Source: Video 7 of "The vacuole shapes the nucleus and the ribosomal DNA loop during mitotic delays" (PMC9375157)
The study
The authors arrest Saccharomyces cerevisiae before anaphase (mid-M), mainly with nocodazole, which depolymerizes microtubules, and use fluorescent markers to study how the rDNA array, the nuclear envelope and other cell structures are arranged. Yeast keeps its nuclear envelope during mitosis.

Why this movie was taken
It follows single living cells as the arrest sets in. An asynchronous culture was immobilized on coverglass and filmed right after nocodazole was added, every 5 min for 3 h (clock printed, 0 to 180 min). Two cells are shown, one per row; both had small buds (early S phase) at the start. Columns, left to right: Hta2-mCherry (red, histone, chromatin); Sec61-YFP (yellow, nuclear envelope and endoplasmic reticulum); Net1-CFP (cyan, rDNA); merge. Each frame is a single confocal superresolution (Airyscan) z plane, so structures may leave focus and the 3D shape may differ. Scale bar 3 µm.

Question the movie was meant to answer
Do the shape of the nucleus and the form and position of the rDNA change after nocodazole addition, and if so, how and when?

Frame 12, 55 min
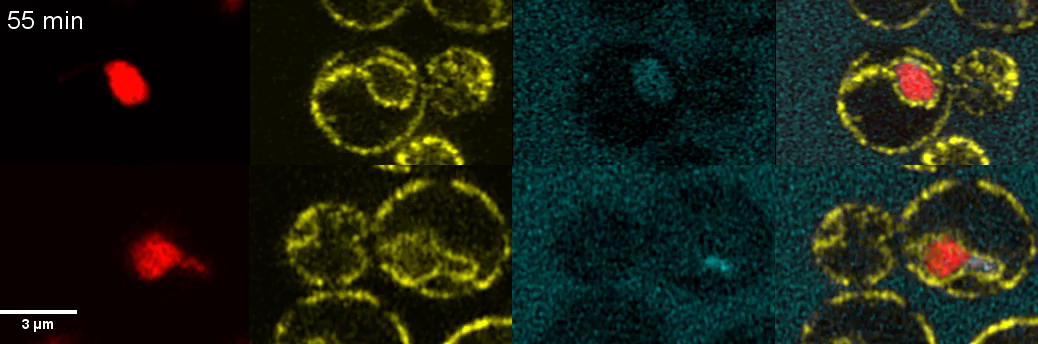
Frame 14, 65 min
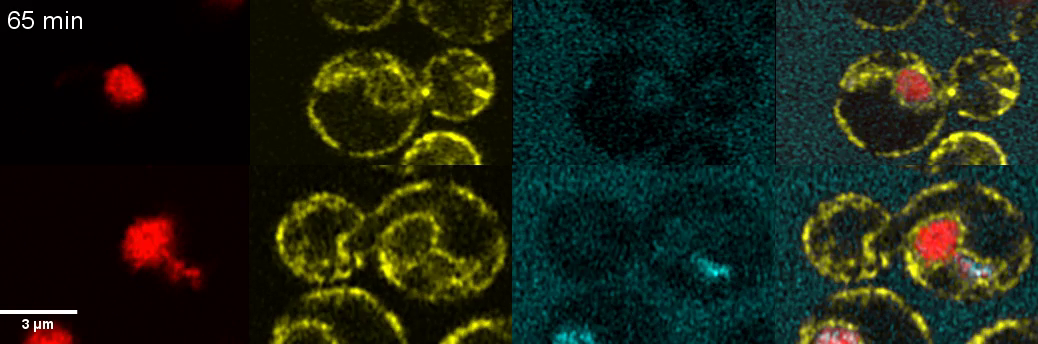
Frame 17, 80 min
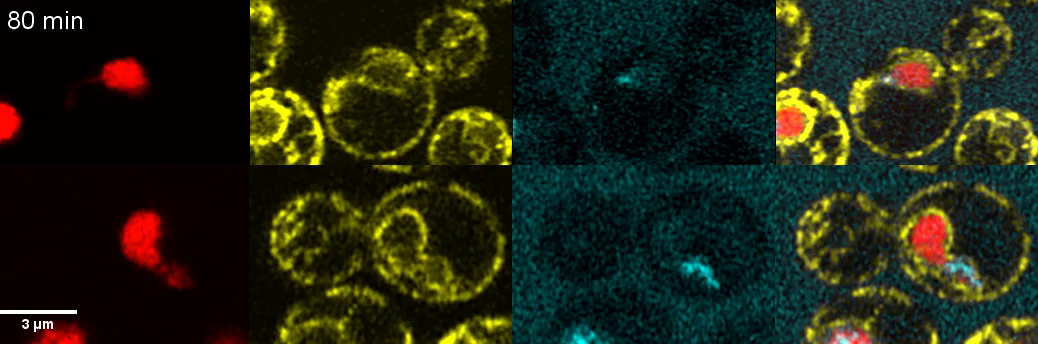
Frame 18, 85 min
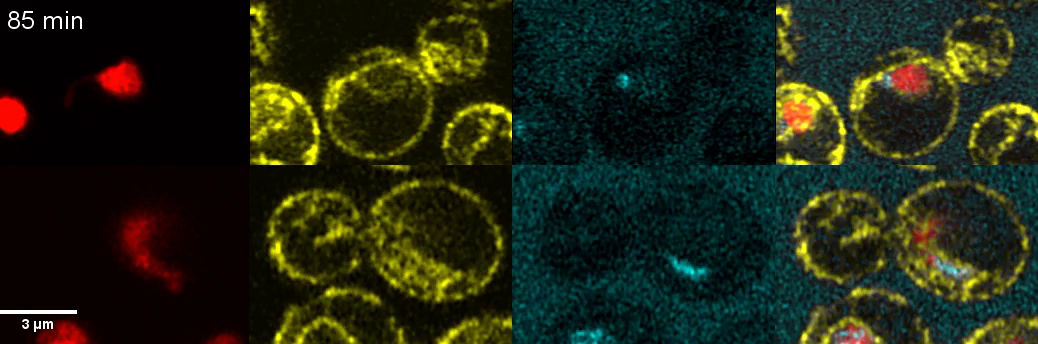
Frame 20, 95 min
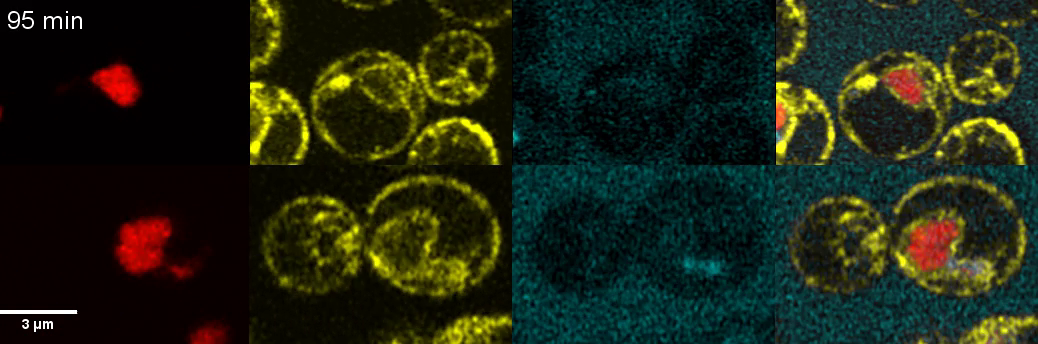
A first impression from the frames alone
Long Hta2 strand with little visible Net1, ending in a knob. Seen: the upper thread reaches about 2.4 µm with no clear Net1 line, and Net1, when visible, sits at its base. In the lower cell Hta2 continues past Net1 into a knob at 70-75 min, and at 115 min the strand stays sharp while Net1 is at background. Inference: non-rDNA chromatin, for example the distal arm of chromosome XII, may be drawn into the extension with its telomeric end in the knob. Alternatives are rDNA stretched too thin for Net1 detection, rDNA that has lost Net1, or a Net1-bearing part just out of plane.

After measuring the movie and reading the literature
Yeast chromatin threads reach beyond the ribosomal genes
In two yeast cells stalled before chromosome separation, a thin chromatin thread about 2-3 µm long lay mostly without the ribosomal-gene marker in the filmed plane; the source paper already shows chromatin ahead of the marker in other cells and explains it as part of chromosome XII.

Two limits come first. No locus is tagged in this movie and only one plane was filmed, so what the thread is made of cannot be tested here; and several measurements went against the first reader's details.

Yeast stalled in nocodazole keep expanding the nuclear envelope, and the nucleolar side of the nucleus can grow into a finger. In 2 of 2 filmed cells a thin histone strand extends along such a finger: in 10 of 10 upper frames at 50-95 min and 5 of 5 lower frames at 105-125 min. It measures about 1.8-2.5 and 2.5-3.3 µm. Net1, the rDNA marker, on the shaft does not exceed neighbouring paths in 8 of 10 upper and 4 of 5 lower frames. In the lower cell the histone signal continues past Net1 at 70, 75 and 105 min.

My first sensitivity control chose bright Net1 objects and was too generous. Choosing rDNA-lobe pixels by dim histone alone gave a Net1 excess of 20-52, against 1-16 on the upper strand. That still favours a Net1-poor strand, but thin rDNA remains possible.

Against the reading: faint Net1 is at the upper tip in 5 of 10 frames, and strong Net1 is at the lower tip at 135 min. Most upper Net1 drifts out of plane. The knob is seen at 70 and 115 min, but on unbiased means it exceeds the shaft in only about half of upper frames and 2 of 5 lower frames. The strand later looks like the rim of a ring, as a loop seen from the side might.

The best explanation is chromosome XII DNA flanking the rDNA, about 0.55. That the knob is the right telomere I put at about 0.2. These are inferences from other cells. The source paper shows histone signal ahead of Net1 in Fig 5F, the distal rDNA flank in about 65% of bars, and the telomere in about half by 3 h. It states the same explanation, 'one of the flanks of cXII, probably up to the corresponding telomere', and draws it in Fig 8A. Fig S1 includes a folded-back arm. The group's later papers repeat the arrangement.

What remains is small: the Video 7 upper finger, described as housing the rDNA, is mostly Net1-poor in this plane from 50 to 95 min, in one cell. No other opened movie gives a firm repeat; V10 has a similar strand, but Net1 is undetectable in its whole nucleus.

Verdict: a real strand, partly overstated details, and an explanation the source paper already gives.

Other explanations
Probabilities with the 0.55 above sum to 1.
1. rDNA stretched below Net1 detection (0.17). For: weak Net1 at the upper tip in 5 of 10 frames, and Net1 on the shaft in 3 of 15 frames; the paper says the array stretches to fit. Against: dim-Hta2 rDNA in the upper cell has higher Net1 (20-52 vs 1-16), an imperfect control.
2. A loop or hairpin seen from the side, with the strand being rDNA whose Net1-bearing part lies mainly just off plane (0.18). For: Net1 moves in and out of plane; Net1 at the lower tip at 135 min; the lower strand later resembles the rim of a ring; the paper says about half of bars are cXIIr loops. Against: the strand itself is in focus without Net1.
3. rDNA that lost Net1 (0.03). No test available; Net1 is present on rDNA in both cells before and after.
4. Centromere-side or other chromosome chromatin (0.04). In the paper the proximal flank is in about 18% and the centromere in about 10% of bars; other chromosomes not tagged.
5. Free histone or bleed-through in the envelope finger (0.03). Against: narrow line with a tip spot; the faint diffuse ring after 125 min could include some.

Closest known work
PMC9375157 (source, opened): nearest. Same: Hta2 ahead of Net1, same chromosome XII explanation with locus tags. Differs: other cells, shorter Net1-free part in Fig 5F. PMC10298490 (review, opened by keyword): finger 'ends up pulling the distal cXIIr arm into the projection'. PMC12090705 (opened by keyword): Nem1 depletion, about 80% of telomere spots in or near the tip of bars; different trigger, interphase. PMC5365125: abstract only, not opened in full. Left as new: only the time course of a mostly Net1-free thread in these two cells.

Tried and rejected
Bright-Net1 object control: kept but downgraded, since it selects for Net1; replaced by an Hta2-selected control. Display clipping: rejected. Panel misregistration: offsets measured and corrected. Automatic traces at 60, 65, 85 and 90 min in the lower cell followed haze or a wrong end and were not used. V10 as an independent repeat: not accepted. Knob by peak/median alone: not accepted as proof because it is biased. A check failed on a missing library.

